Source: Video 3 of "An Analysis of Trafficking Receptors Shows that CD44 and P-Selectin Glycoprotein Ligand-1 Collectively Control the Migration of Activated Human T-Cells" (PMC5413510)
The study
The authors activate human blood T-cells in culture, use siRNA to reduce candidate E-selectin ligands (CD44, PSGL-1, CD43, alone or combined), and test how the cells interact with E-selectin under flow.

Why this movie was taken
It is the scrambled-siRNA control of the knockdown series. T-cells were treated with bromelain to strip surface proteins, transfected, and used 24 h later. In a parallel plate flow chamber they were perfused over a confluent monolayer of CHO cells expressing E-selectin (CHO-E). The methods give 0.3 dyn/cm² for 2 min, then steps from 1 to 5 dyn/cm² every 30 s; which part of this the file covers is not stated. Single panel, no fluorescent marker described. Recorded at 1 frame per second and displayed at 5 frames per second; no clock or scale bar.

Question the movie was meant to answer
How do control-transfected T-cells behave on the E-selectin-expressing monolayer under flow, and does this change as shear stress changes?

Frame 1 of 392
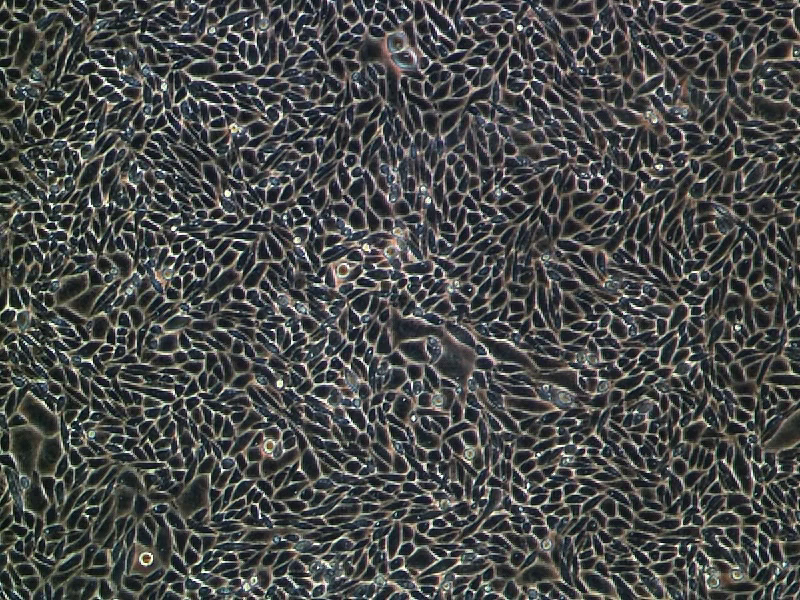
The CHO cells stand in for inflamed endothelium, packed edge to edge and displaying E-selectin to whatever flows over them. E-selectin binds sialyl Lewis X-type sugars carried by T-cell glycoproteins such as PSGL-1, CD43 and CD44. In vessels and other flow chambers, these bonds form and break within fractions of a second to seconds, so a captured cell rolls as new bonds form at its front and old ones fail at its rear. Here bromelain has stripped the old surface proteins, and the scrambled siRNA should let the T-cells remake their ligands. The control therefore asks how well a near-complete ligand set captures cells, and whether that grip holds as shear rises.

The monolayer is confluent, its spindle-shaped and polygonal cells meeting at phase-bright borders with no obvious bare gaps, so nearly all of the floor can offer E-selectin. A few much larger, flat cells are probably polyploid CHO cells. Scattered small, refractile round bodies sit on the layer; some may be T-cells already settled or captured, but the larger ones, haloed, could be rounded, dividing or dying CHO cells. One frame cannot separate these, nor show whether flow has begun; displacement from frame to frame will.

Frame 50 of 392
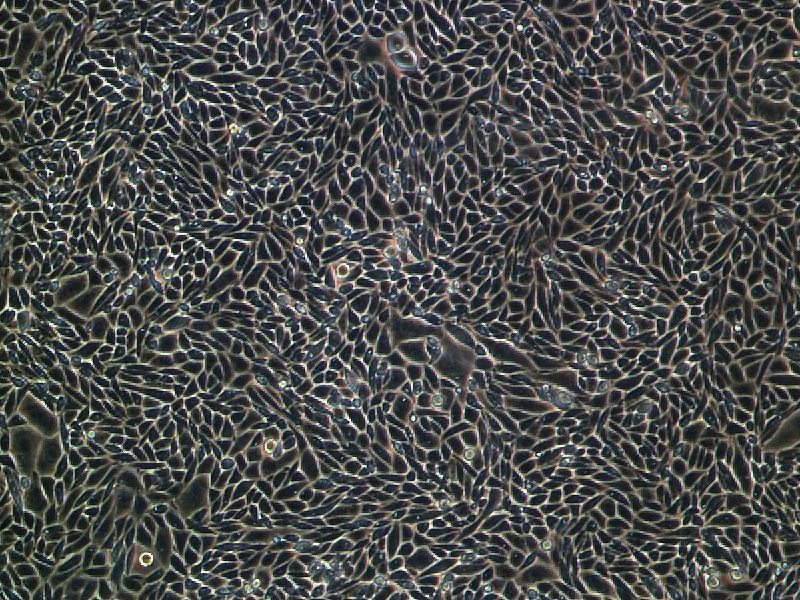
A few small round cells, probably T-cells, are held at the E-selectin surface and give way only slowly over these roughly 49 s. Several, including one on the upstream side of the large haloed body, shift by less than one of their own diameters, all roughly the same way, while the CHO borders beside them stay put. One moves faster: it covers about two diameters in the first 8 s, then can no longer be told apart from a cluster of rounded cells just ahead. The shared direction suggests weak flow, with selectin bonds turning over slowly enough to permit creep or slow rolling. Passive drift of loosely settled cells would look similar, and no shear step can be identified.

The large haloed bodies and many other round ones keep their places, which favours rounded CHO cells for the largest. No clear build-up of new T-cells is visible, so this stretch shows retention more than capture.

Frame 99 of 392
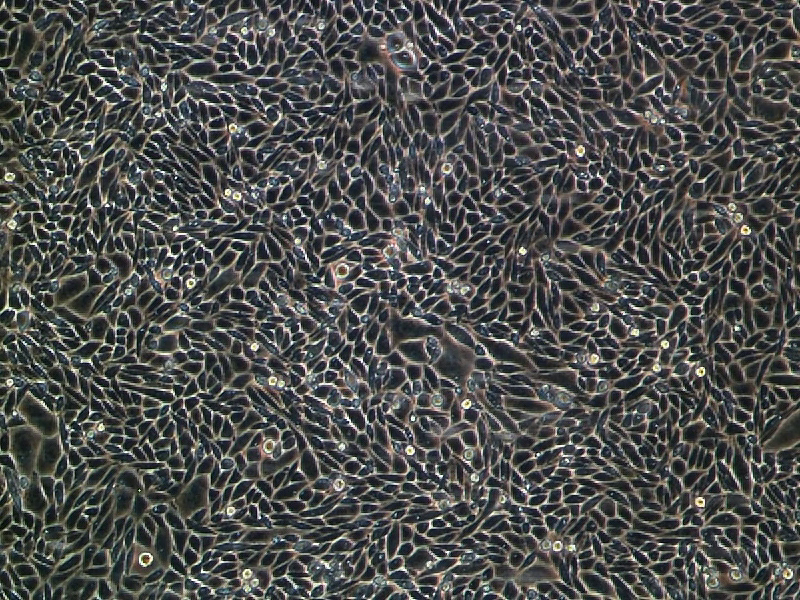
T-cells reach the E-selectin monolayer as a sudden front, and it starts catching them at once. A few faint streaks precede it, then at about frame 59 many cells sweep by within one or two seconds, each smeared along the flow because it is too fast to resolve. A first newcomer already holds beside a rounded CHO cell at frame 60, so capture means abrupt braking. By frame 99 about sixty bright, round cells are scattered over the layer.

Captured cells roll slowly downstream at unequal speeds: one covers about three diameters in 24 s, another under two, and the first newcomer slows almost to a stop. Probably each cell's ligand density and the local E-selectin set how many bonds share the load. Binding to other CHO surface molecules cannot be excluded here.

Steady build-up fits the protocol's low-shear accumulation phase, which probably starts near this front, though no shear value is visible.

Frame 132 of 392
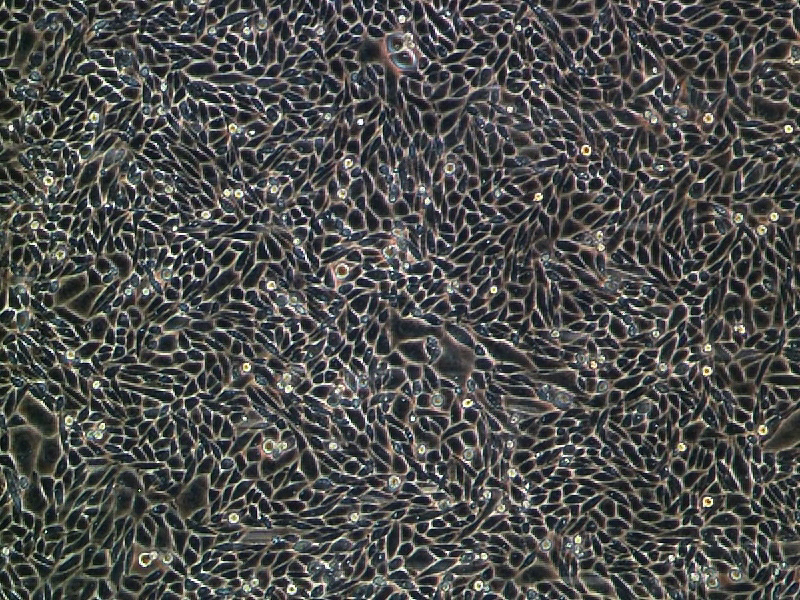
The E-selectin monolayer keeps gaining T-cells. In the most active area the bright round cells rise from under ten to roughly twenty in 33 s, while unresolved smears show others still passing overhead, so capture continues to outpace release.

Once caught, the T-cells behave very differently from one another. One rolls about eight diameters downstream in an uneven rhythm, with two faster spells separated by slower ones. Another covers about five, then nearly stops, while a neighbouring pair and several single cells barely move. This jerky motion fits a load carried by only a few bonds: losing one lets the cell lurch, and new bonds brake it. Patchy E-selectin on the CHO cells, uneven ligand density between T-cells, or the bumpy monolayer could each contribute.

Some newcomers stop against rounded bodies or other T-cells, perhaps lodging there or being slowed by cell-to-cell contact. No general speeding up or mass detachment marks a shear step, so accumulation at steady, low shear remains the likeliest reading.

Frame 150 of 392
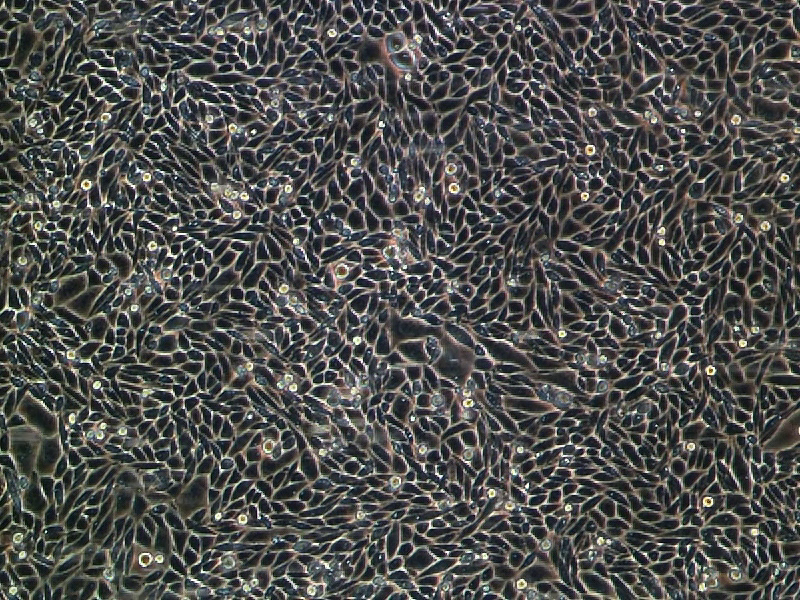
Capture continues, and the captured T-cells show several grades of grip on E-selectin. One rolls about four diameters downstream in the first 6 s, then holds in one spot for the remaining 12 s. Another lurches about three diameters between two closely spaced views and then slows. A third creeps little more than one diameter in 18 s, and a newcomer that appears midway barely moves afterwards. A rolling cell that stops so firmly has probably reached a patch where enough bonds form at once that losing one no longer frees it, though a ridge in the monolayer could also hold it.

Two neighbouring T-cells become a small cluster as another rolls up behind them. In other leukocytes, adherent cells help to capture more through L-selectin and PSGL-1, but here slowed local flow or an E-selectin-rich patch could equally gather them.

Fast streaks still pass, and there is no collective acceleration or loss, so no shear step is evident.

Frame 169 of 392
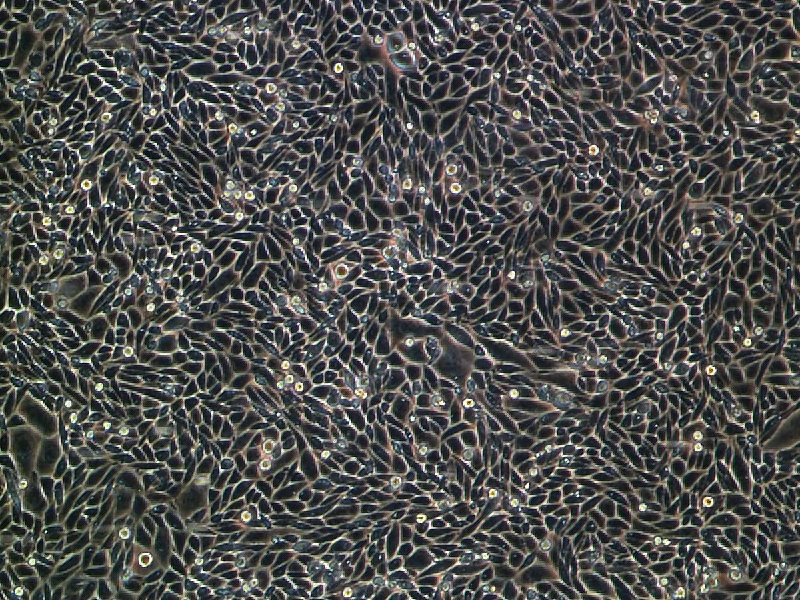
The captured T-cells are still switching between rolling and arrest, and arrest on E-selectin proves reversible. One cell holds its place for about 9 s, then rolls some six diameters downstream in the next 10 s. Another does the opposite, rolling about ten diameters at a fairly even pace over 16 s before nearly stopping. Two neighbours barely move throughout. Probably a held cell lets go when several of its bonds fail before others form; a brief flow disturbance or a knock from a passing cell could also free it.

One newcomer lands by frame 156, creeps, advances about two diameters, and is then no longer resolved. A pale smear just downstream suggests it sped up or detached, though a passing cell could have made it.

Another T-cell rolls about four diameters to join a small cluster. Fast cells still pass, and cells stop and start independently. A rise in shear should affect them together, so no step is evident.

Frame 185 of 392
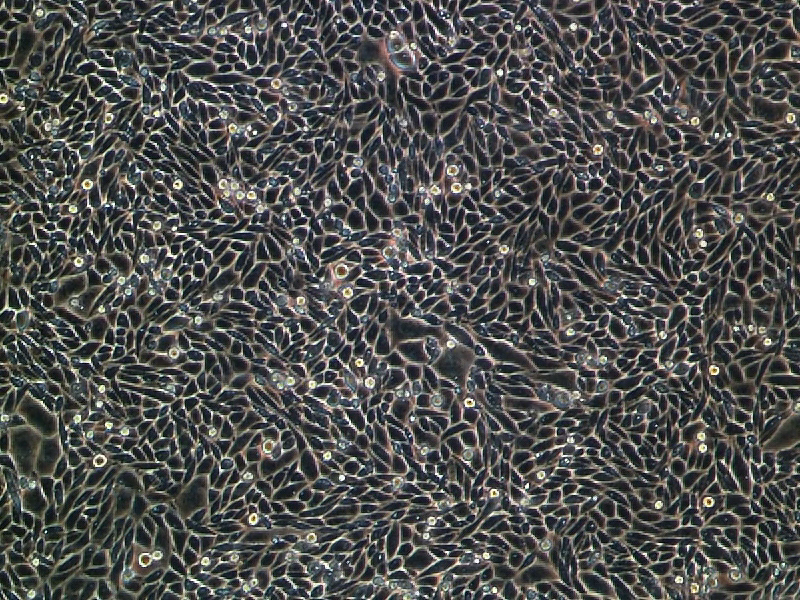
The T-cells now feel a rise in shear. At frame 179 rolling quickens across the whole layer within a second: cells followed through that moment roughly double their mean speed, about two thirds of them moving faster, and over a quarter of those that had been nearly still start to move. The jump comes 120 s after the T-cell front arrived, as expected when the protocol's two minutes at 0.3 dyn/cm² end. Higher drag probably loads each E-selectin bond more, so bonds fail sooner.

Most cells still keep their grip. One stays fixed for at least 11 s, then is gone 2 s later; a blurred round body about eight diameters downstream may be that cell. Another holds for about 5 s, rolls some five diameters, then slows. A larger newcomer, perhaps an activated blast, advances in lurches, consistent with a few bonds carrying its load. Another cell appears to roll across a single large, flat CHO cell, so that cell probably displays E-selectin too.

Some T-cells barely move throughout, and the number held stays level: this step turns hold into rolling more than it strips cells away.

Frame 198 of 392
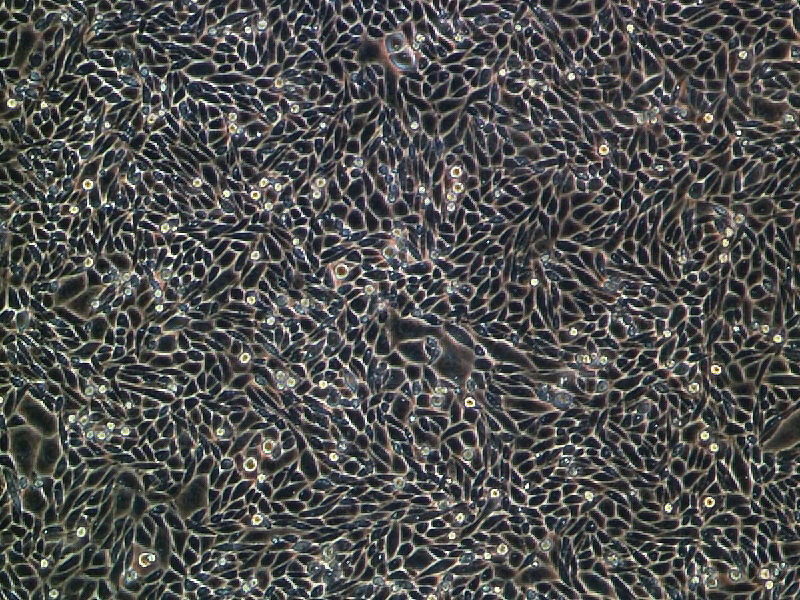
T-cell clusters on the E-selectin layer now prove as reversible as single-cell arrest. A tight group of about five loosens between frames 189 and 194, and by 198 several separate T-cells lie a few diameters downstream. The members probably kept their own selectin bonds to the CHO cells and held each other only weakly. Blurred passing cells at frame 191 could have helped to dislodge them. Elsewhere, two T-cells roll up behind two held ones, so groups form while others disperse.

One single cell holds for about 4 s, rolls some six diameters within 5 s, then stops again. The larger T-cell keeps rolling, almost pauses by 196, then appears to lurch about six diameters in 2 s and stops beside a rounded CHO cell. That body may be braking it, or new bonds may have formed there.

Many T-cells barely creep, but the population still rolls faster than before the step at 179. There is no further jump here, so single releases at different times look like chance bond failures under this new, steady load.

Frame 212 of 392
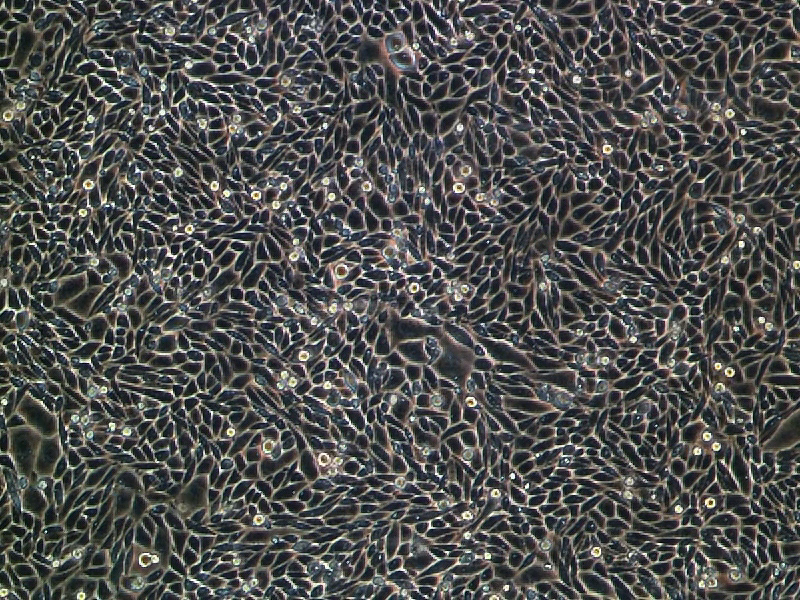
A second rise in shear quickens the T-cells at frame 209, 30 s after the first, as the stepped protocol predicts. Cells followed across it go from about 0.8 to 1.5 µm-scale shifts per second, almost doubling, and about a third of those that were nearly still begin to move. Passing cells smear longer too, an independent sign of faster flow.

The larger T-cell shows it well: it jumps about two of its own diameters by frame 200, slows to a crawl until 207, then rolls faster to reach two smaller cells. Lodging against a rounded CHO cell was therefore at most a brief brake. A column of T-cells loosens after 207, its downstream members apparently moving ahead while the upper two creep, again suggesting weak contacts between T-cells.

Other cells move on their own timing: a smaller one rolls fastest around 205–207, and another holds until about 203, then moves two to three diameters. Chance bond failure thus continues between steps. Many T-cells, including a compact cluster that stays together, still barely move, so their bonds probably share the added load.

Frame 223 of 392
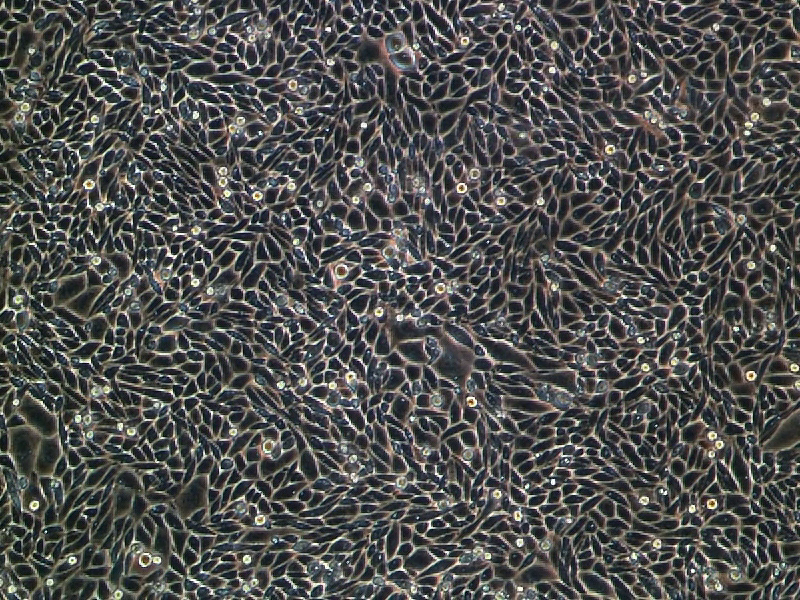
The T-cells roll fast at first, then regain part of their grip while shear is still raised. Their mean speed stays high until about frame 220 and then drops by roughly a third, with no new step. Cells that stay bound probably recruit more E-selectin bonds, or settle where E-selectin is dense.

One cell rolls about six diameters over these 11 s, with its fastest stretch around frames 216–217, when the population is also fast, while others keep their places or shift by less than a diameter. T-cells approaching the upstream edge of the large, flat CHO cells slow to a creep after 219. This matches the general slowing, so a special effect of that edge need not be assumed.

The small T-cell group upstream of those cells' far side disperses, while one cell apparently rolls up behind two held ones to form a short column. Contacts between T-cells therefore still look weak, with each cell probably anchored by its own selectin bonds. The number held hardly changes, so captured cells are being redistributed more than lost.

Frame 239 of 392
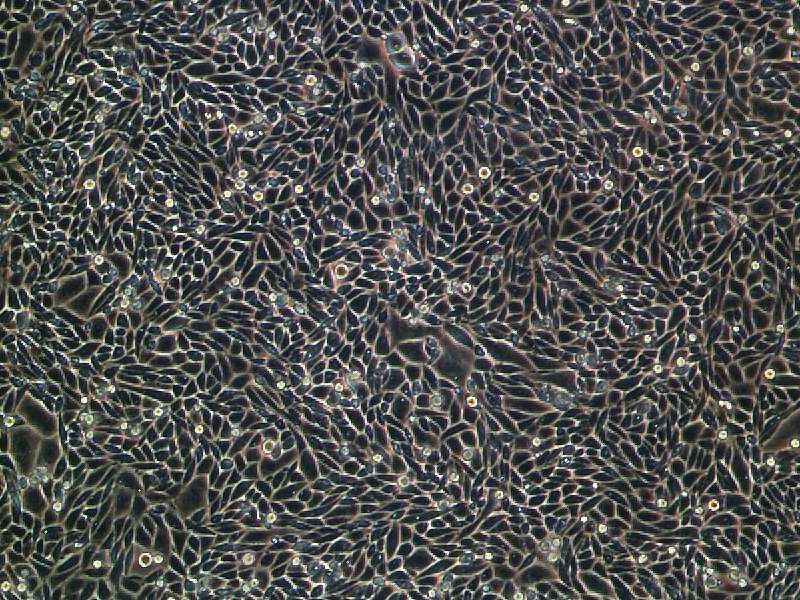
Between shear rises, release is a single-cell decision even among T-cells held side by side. In a tight trio that creeps together until 228, the middle cell advances about seven diameters along the same line by 231, then creeps less than one more over the next 8 s. Its neighbour starts downstream by 231, nearly halts, and jumps about four diameters only after 236. The third creeps just one diameter throughout. Sharing the same flow and nearly the same patch, the three probably differ in ligand density or in how many E-selectin bonds happen to be closed.

The first runaway brakes at a large, flat CHO cell, adding support for adhesion there, although its raised edge could also slow the cell. Elsewhere a larger T-cell creeps about two diameters, and a newcomer present by 231 rolls about three.

The last frame is different: at 239 the T-cells lurch together, their mean shift more than one and a half times that of the second before. It falls 30 s after the rise at 209, so a third shear step has probably begun. The population is still almost complete, with no net loss yet.

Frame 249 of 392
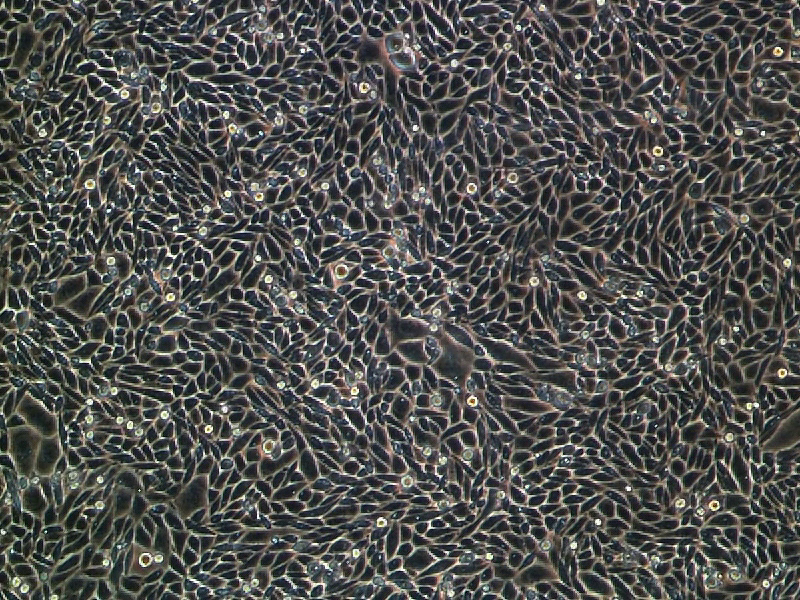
The third rise in shear releases T-cells across the layer at once, and those that stay soon slow again. Rolling is fastest at frames 239–241, then falls back by about half within some 7 s. Passing cells are now drawn into still longer, fainter smears, confirming that the flow itself is faster. This step also begins to cost cells: of nearly 130 held at the start, roughly a tenth are gone by 249.

Individual cells respond with different delays. One member of a small group stays put until about 242, then rolls some six diameters, fastest at 244–246, while the cell just beside it does not move. A pair of larger haloed cells splits the same way: one advances two to three diameters and the other barely creeps. Another creeps until 246 and only then lurches nearly four diameters in 3 s. Shear therefore sets the load for all, but the number of E-selectin bonds, or differences in ligand density, probably decides which cell gives way and when.

The renewed slowing while flow stays fast suggests that retained cells add bonds, or reach better patches, rather than that shear has dropped.

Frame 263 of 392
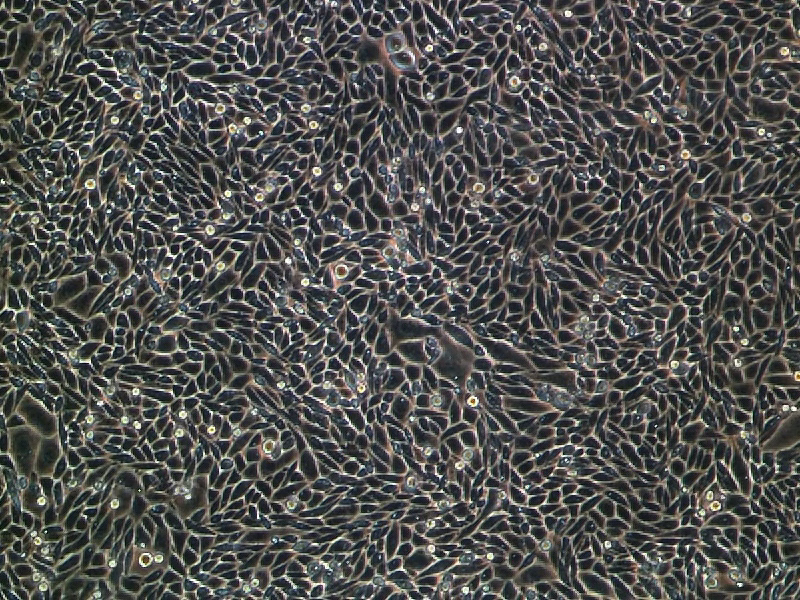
The T-cells are on a steady plateau of higher shear, where slow loss outweighs capture. The number held falls by about a tenth over these 14 s, yet the remaining cells roll no faster, so those most easily freed are probably leaving while better-bound ones stay.

Release remains cell by cell. Of several T-cells held close together, one shifts by less than a diameter, while its neighbour creeps forward and then quickens after frame 258, covering four to five diameters. Upstream of them, a larger T-cell rolls about seven diameters by 258 and is no longer identifiable there by 261, probably because its last bonds failed.

Capture also continues. A newcomer present by 251, near the large, flat CHO cells, advances about one diameter in 3 s and then slows, as expected when more bonds begin to share the load.

Beside it, a pale, irregular clump, perhaps aggregated T-cells or dying CHO cells, barely moves until 258 and then travels about nine diameters by 263. Its size probably catches more drag, since a single T-cell alongside only creeps. Elsewhere firm holders stay fixed and others creep two to three diameters.

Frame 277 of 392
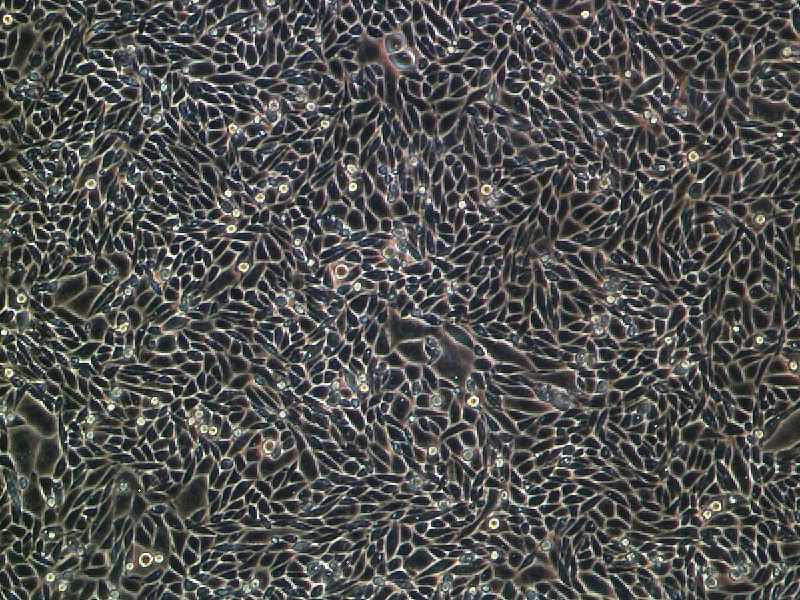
A fourth rise in shear reaches the T-cells at frame 269, again 30 s after the last: their mean rolling speed about doubles within a second, then eases over several seconds. Few of the firmly held cells are set moving, so those that survived the earlier rises are probably the better-bound ones.

The step sorts them. One T-cell speeds up over about eleven diameters by 270 and is no longer identifiable by 272; another creeps until 272 and is gone by 275. A newcomer travels some ten diameters in 5 s, accelerating, as expected if bonds fail faster than they form. The irregular clump had already left by 265, consistent with heavy drag.

Other T-cells gather. One member of a loose group stays fixed throughout; an upstream neighbour rolls about two diameters and stops beside it by frame 270. Another covers roughly six diameters, quickening after 270, and reaches the group by 275. The fixed cell may slow the nearby flow or sit on an E-selectin-rich patch, and direct T-cell contact could also help brake the newcomers. Losses prevail overall, with about a tenth fewer cells held than at 263.

